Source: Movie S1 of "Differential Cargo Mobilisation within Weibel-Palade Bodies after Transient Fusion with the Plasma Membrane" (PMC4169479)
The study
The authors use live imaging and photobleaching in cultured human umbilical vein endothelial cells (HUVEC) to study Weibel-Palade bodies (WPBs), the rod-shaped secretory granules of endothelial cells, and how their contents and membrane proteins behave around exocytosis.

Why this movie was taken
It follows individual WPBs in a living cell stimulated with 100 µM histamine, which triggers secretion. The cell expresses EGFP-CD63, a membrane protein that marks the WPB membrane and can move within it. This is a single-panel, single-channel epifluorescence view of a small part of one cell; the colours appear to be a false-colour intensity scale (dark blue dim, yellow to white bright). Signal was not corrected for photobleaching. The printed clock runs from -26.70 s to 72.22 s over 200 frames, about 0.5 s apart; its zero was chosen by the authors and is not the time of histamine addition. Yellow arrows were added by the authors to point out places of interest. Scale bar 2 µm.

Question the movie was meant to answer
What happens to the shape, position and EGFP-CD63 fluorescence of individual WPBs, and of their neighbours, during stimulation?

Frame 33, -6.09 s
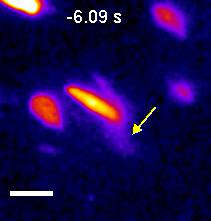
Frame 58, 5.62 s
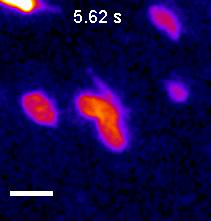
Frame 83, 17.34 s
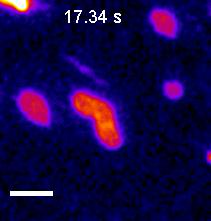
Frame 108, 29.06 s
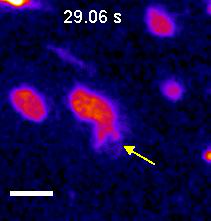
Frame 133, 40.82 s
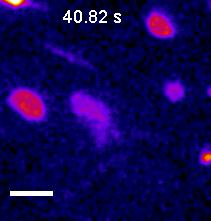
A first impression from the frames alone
The merged body holds its CD63 for about 28 s before a sudden second opening. Seen: the bent body stays bright and evenly labelled from about 5 s to 27.65 s, then its lower lobe collapses within a couple of frames (from about frame 106). Established: WPB pores can stay narrow or reseal, and opening to neutral pH removes the rod shape. Inference: the faint body had opened at about -18.3 s, but its pore must have been closed or impassable to CD63 when the rod joined, and later reopened or a new site fused. A granule might thus be reused as a fusion target and exocytose twice. If the older body had resealed and reacidified, its lumen would not obviously have collapsed the rod, so its pH at the moment of joining is a real puzzle.

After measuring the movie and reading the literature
Fused granule pair keeps its membrane, then opens
In one recorded event, two storage granules of a blood-vessel cell joined, kept their shared membrane protein for about 28 seconds, then lost it when the pair appeared to open at the cell surface, as the authors themselves report and plot.

The deciding test is missing. Nothing in this movie reports whether the granule lumen was open to the medium between 5 and 27 s, so pore closure, lumen pH and the site of the second opening are untested. Everything below rests on one joined pair in one cell.

What is seen is real. When the bright rod joins the faint granule at clock zero, EGFP-CD63 spreads into the faint partner without visible net loss (211.6k to 219.7k) and is nearly even along the bent body by about 5-6 s. From 5 to 23 s the pair fades by 0.57 % per second. That is faster than two of three rounded neighbours and not faster than the third, so a slow leak of up to about 0.4 % per second remains possible. Loss then begins at 27.9 s (range 26.0-29.1) with a time constant of 10.6 s. The lower lobe loses share sharply at frame 106, but it had been drifting since about frame 100, and I withdraw an earlier claim that it contracts before CD63 leaves. A focus disturbance at 23.9-24.8 s recovers and cannot explain a permanent local loss.

What it means is only partly settled. The middle rod loses its CD63 with a time constant of 1.7 s, and the source argues that open pores are lipidic and let CD63 escape rapidly. A sealed or nearly sealed body is therefore the best reading, at about 65 %. Against certainty, two of four other collapsed rods kept most of their CD63 and one lost just over half and then held. A pore that changes pH but does not pass CD63 remains a fair rival. That the faint granule had opened before rests on its abrupt shape change and the authors' reading. The pH puzzle has an easy answer by inference: a granule resealed for under 20 s may still be neutral and swollen, and unfolded von Willebrand factor does not refold.

It is not new. The paper presents this very event as cumulative fusion, marks the second opening with the third arrow, states that the compound structure lost its content about 30 s after forming, and plots redistribution, plateau and loss in Fig. 4D. Later work describes persistent fused granules that close and serve as fusion targets. What remains is a time constant, a comparison with neighbours, and an explicit but untested resealing inference. Impermeant dye added during the quiet interval would test it.

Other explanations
(a) Pore open throughout but impassable, or nearly so, to CD63. For: a neutral lumen would explain the rod's collapse; 2 of 4 other collapsed rods kept most CD63; a slow leak is possible. Against: the source's lipidic-pore argument and Rab35 entry with tau 3.16 s. About 25 %.
(b) The faint granule never opened before 28 s, so this was granule-granule fusion then one exocytosis. For: no dye, faint hazy object. Against: abrupt rod-to-blob change, the authors' reading, and collapse of the rod on joining. About 10 %.
(c) Focus, bleaching or display artefact. Against: permanent, local loss while neighbours persist, arrow masked. Under 3 %.
(d) Rupture or contraction of the lower lobe at 28 s. The ragged end is seen, but the order of contraction and loss is not resolved. Compatible with opening; not separable.
(e) Old pore reopening versus a new site: cannot tell.

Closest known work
Nearest: PMC4169479 (source; opened), the same event described and plotted. Left as new: only the loss time constant, the comparison with neighbours, and the explicit resealing inference.
PMC5558267 (opened): fused WPBs persist, pores close after about 60-75 s, and fused WPBs become targets for cumulative exocytosis, more so when dynamin or AP-2 is blocked; its introduction says recaptured carriers in other systems can re-fuse. It differs in using PMA with VWF and EM readouts, and the passages read do not follow CD63 in one pair through a second opening. Its 60-75 s is longer than the roughly 18 s available here.
PMC3843139 (opened by keyword): WPB pores may flicker before closing or expanding; lingering kisses are about 10 % of fusions. No granule-granule fusion in the passages read.
PMC8717947 (review; opened by keyword): cites compound and cumulative WPB fusion, including this source.
Babich 2008 and Valentijn 2010 are known only through these citations and were not opened.

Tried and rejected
Withdrawn after a noise test: that the lower lobe contracts about 1 s before CD63 leaves (the change-point range 26.0-29.1 s spans it, and drift starts near frame 100). Withdrawn: that the plateau fades no faster than all neighbours (faster than 2 of 3). A halo measurement of CD63 spreading into the plasma membrane was inconclusive. CD63 loss at the faint granule's first opening could not be measured because haze dominates. The first unmasked sums jumped with the arrow and were replaced. A focus cause for the 28 s event was rejected. Searches found no closer WPB case of opening, joining and reopening.

